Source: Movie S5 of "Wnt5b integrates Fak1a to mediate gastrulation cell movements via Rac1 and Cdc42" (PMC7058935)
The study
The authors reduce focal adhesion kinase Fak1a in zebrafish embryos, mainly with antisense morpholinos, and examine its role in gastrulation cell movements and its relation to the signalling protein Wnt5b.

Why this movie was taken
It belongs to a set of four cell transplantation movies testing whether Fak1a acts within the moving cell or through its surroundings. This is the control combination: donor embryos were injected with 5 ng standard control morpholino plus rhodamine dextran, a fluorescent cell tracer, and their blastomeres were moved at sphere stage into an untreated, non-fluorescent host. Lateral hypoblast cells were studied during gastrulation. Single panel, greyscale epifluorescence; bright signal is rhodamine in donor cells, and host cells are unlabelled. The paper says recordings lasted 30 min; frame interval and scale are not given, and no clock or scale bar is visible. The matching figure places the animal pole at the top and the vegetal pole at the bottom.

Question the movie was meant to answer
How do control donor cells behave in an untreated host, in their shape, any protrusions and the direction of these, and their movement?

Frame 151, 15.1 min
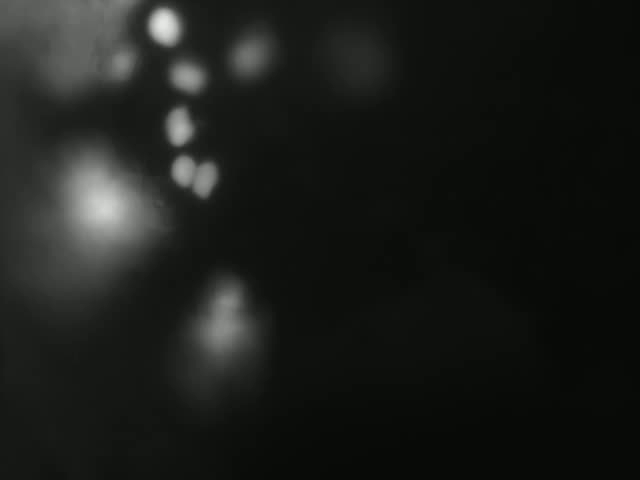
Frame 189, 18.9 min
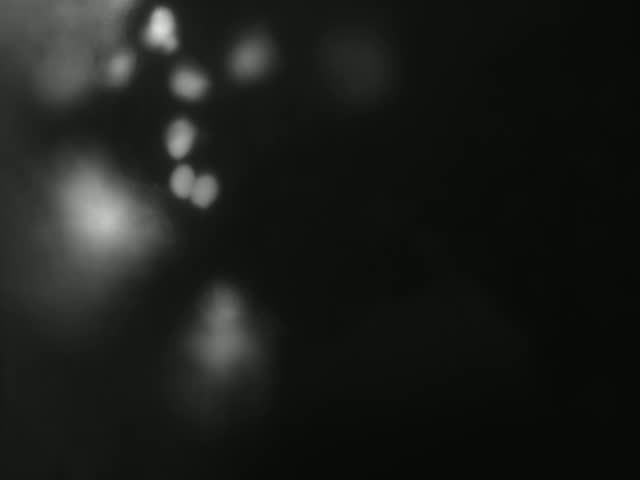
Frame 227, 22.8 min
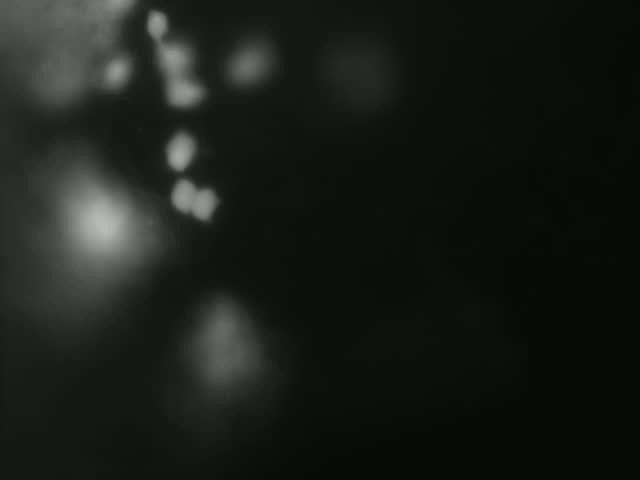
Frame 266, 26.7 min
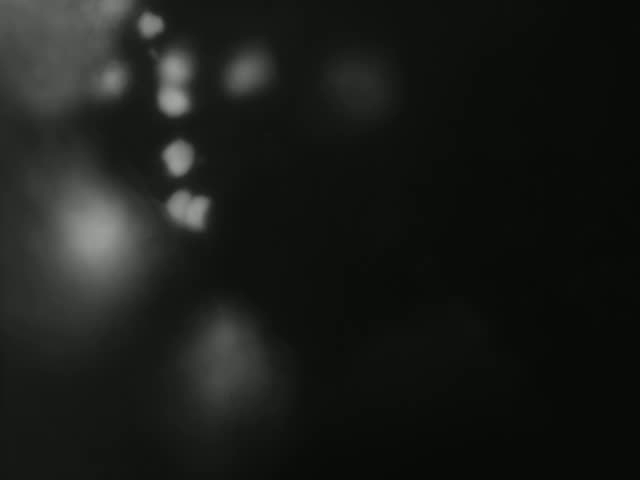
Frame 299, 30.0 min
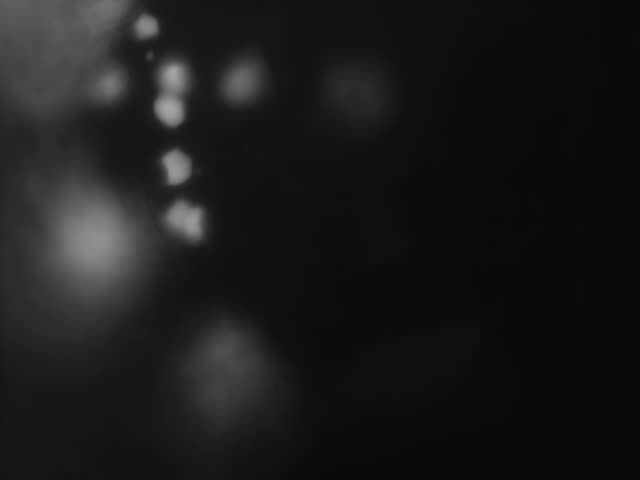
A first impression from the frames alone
The small uppermost donor holds its animal-vegetal level while its neighbours drift past, a possible hidden animalward movement. Seen: from about 15 min the animal part of this donor, and later the small body, stays at nearly the same level. Out-of-focus donors on both sides at nearby levels keep drifting vegetally by roughly half to one cell diameter, and all shift sideways the same way. Inference: if the drift is embryo turning or tissue flow, this cell moves animalward relative to its surroundings, the direction known for early hypoblast migration. My notes judged that no donor migrates on its own, largely in the image frame. This is the best candidate exception. Anchorage to a slower layer, a different depth, or a steeper speed gradient near the animal side would look similar.

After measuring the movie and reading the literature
A splitting cell body, not a hidden climber
One labelled cell body in a fish embryo seems to hold its place while its neighbours drift away, but in this single case it is one half of a body that comes apart in two: one half lags, the other runs ahead, and their midpoint drifts roughly with the neighbours.

The decisive test, comparison with host cells at the same depth, cannot be run: hosts are unlabelled and the background has no usable texture. What follows concerns one body in one movie.

The first reader saw something real. From about 15 min the uppermost donor body stays at nearly the same animal-vegetal level (+0.7 px) while 6 of 6 reference tracks move 21 to 45 px vegetally. Repeated frames are present but no splice or later saturation that could create this.

Still frames hid what the body is. Between about frames 165 and 230 it comes apart. A second body emerges on its vegetal right side, a thin bridge lasts until about 230, and a small dot later lies between them. The 'small body' is only the animal half of the earlier object. The vegetal half travels 51 px; their midpoint moves 26 px (30 px weighted by brightness), within the range of the references. With a drift that varies by level, the halves have opposite residuals, -20.6 and +29.8 px, and the midpoint +4.6 px, error 4.6. The opposite signs hold in all three drift models.

Some measurements go against a simple account. The brightness-weighted midpoint is up to 2.4 errors off, though vegetally. After separation the animal half still lags by 5 to 10 px, 2.0 to 3.4 errors. The parent shows no clear lag beforehand (at most 1.2 errors), but it touched the image border until about frame 120, and its level lies beyond the fitted cells. I therefore put 0.85, not certainty, on separation explaining most of the holding, and 0.1 on a real animalward contribution. The animal edge does not advance: it stands still and then recedes 9 px.

The cause of the separation is untested. Bridge and dot favour division; the small sharp upper half, a third lobe and unbalanced fitted flux favour two stacked cells. Division: about 0.5. I saw no such event in 0 of 3 other transplant movies, on sampled frames only.

The source text and figures read do not mention the event. The nearest paper opened, PMC9473572, corrects tracks for epiboly and excludes donors that divide or overlap, so the confounder is already known. Nothing biological is left as new.

For anyone reusing the movie, one separate point: its opening scene is Figure 6c, labelled MO > UT, and S3, S4 and S6 match 6a, 6b and 6d. By the figure, this is not the control. I can show the conflict but not resolve it.

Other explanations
(1) Two donors stacked in depth sliding apart. For: bright parent, D1 sharp and D2 blurred, third lobe. Against: steady single outline beforehand, bridge, dot. About 0.4; it leaves the account of the holding unchanged, but would be real relative movement of two cells. (2) Independent animalward migration by D1. For: post-split lag of 5-10 px (about 2-4 um in 6 min if the Figure 6 bar, roughly 0.43 um per px, applies). Against: no clear lag before the split, animal edge recedes rather than advances, D1 itself moves +4.1 px vegetally after the split, extrapolated field. About 0.1 as a real contribution. (3) Speed gradient or depth difference. For: speed rises vegetally (10.7 px at the top, 22-24 px lower, frames 60-150) and D1 differs in focus from the side donors; adding a y-gradient cuts D1's residual from -31.8 to -20.6 px. Against: does not explain D2 running ahead or onset with the split. A contributor. (4) Centroid passing from a whole body to its animal half: true, and part of the claim. (5) D1 is a fragment or bleb rather than a cell: not excluded.

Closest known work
Nearest, PMC9473572 (opened, passages): transplanted marginal cells tracked relative to epiboly; wild-type cells move animalward, toddler mutant cells are often dragged along with epiboly, and cells that divided or overlapped another transplanted cell were excluded. Same: transplanted donors and the same confounders. Differs: corrected for epiboly, actin label; here one dextran-filled body with no host reference. PMC7335183 (opened, passages): dorsal epiblast divisions oriented along the animal-vegetal axis; here one possible division in a lateral donor. PMC11871229 (opened, passages) and PMC5679751 (opened, passages): animalward lateral mesoderm migration. PMC7058935: source paper. Left as new: nothing biological beyond one example; only the movie-to-figure label conflict.

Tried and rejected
Gaussian tracking of c3 jumped to another cell; windowed centroids used instead. p1/p2 tracks merged after 225; joint outline used. The far-right blur widens, so only its centre was used. Fitted fluxes do not balance and served only as weights. Background registration gave meaningless shifts. Movie S3 as a positive control is weaker than I first wrote: of 4 donors tracked, one track switched cells in its first 75 frames (chainlow; later -2.2 px), one (-15.0 px) touches a chain cell late and may be contaminated, one hardly moved (-1.0); only one isolated donor gives a usable animalward shift in the image (-9.9 px, frames 150-299), having moved +13.6 px vegetally before that. A small dot beside them moved +10 px. These tracks were not overlaid on frames for checking.

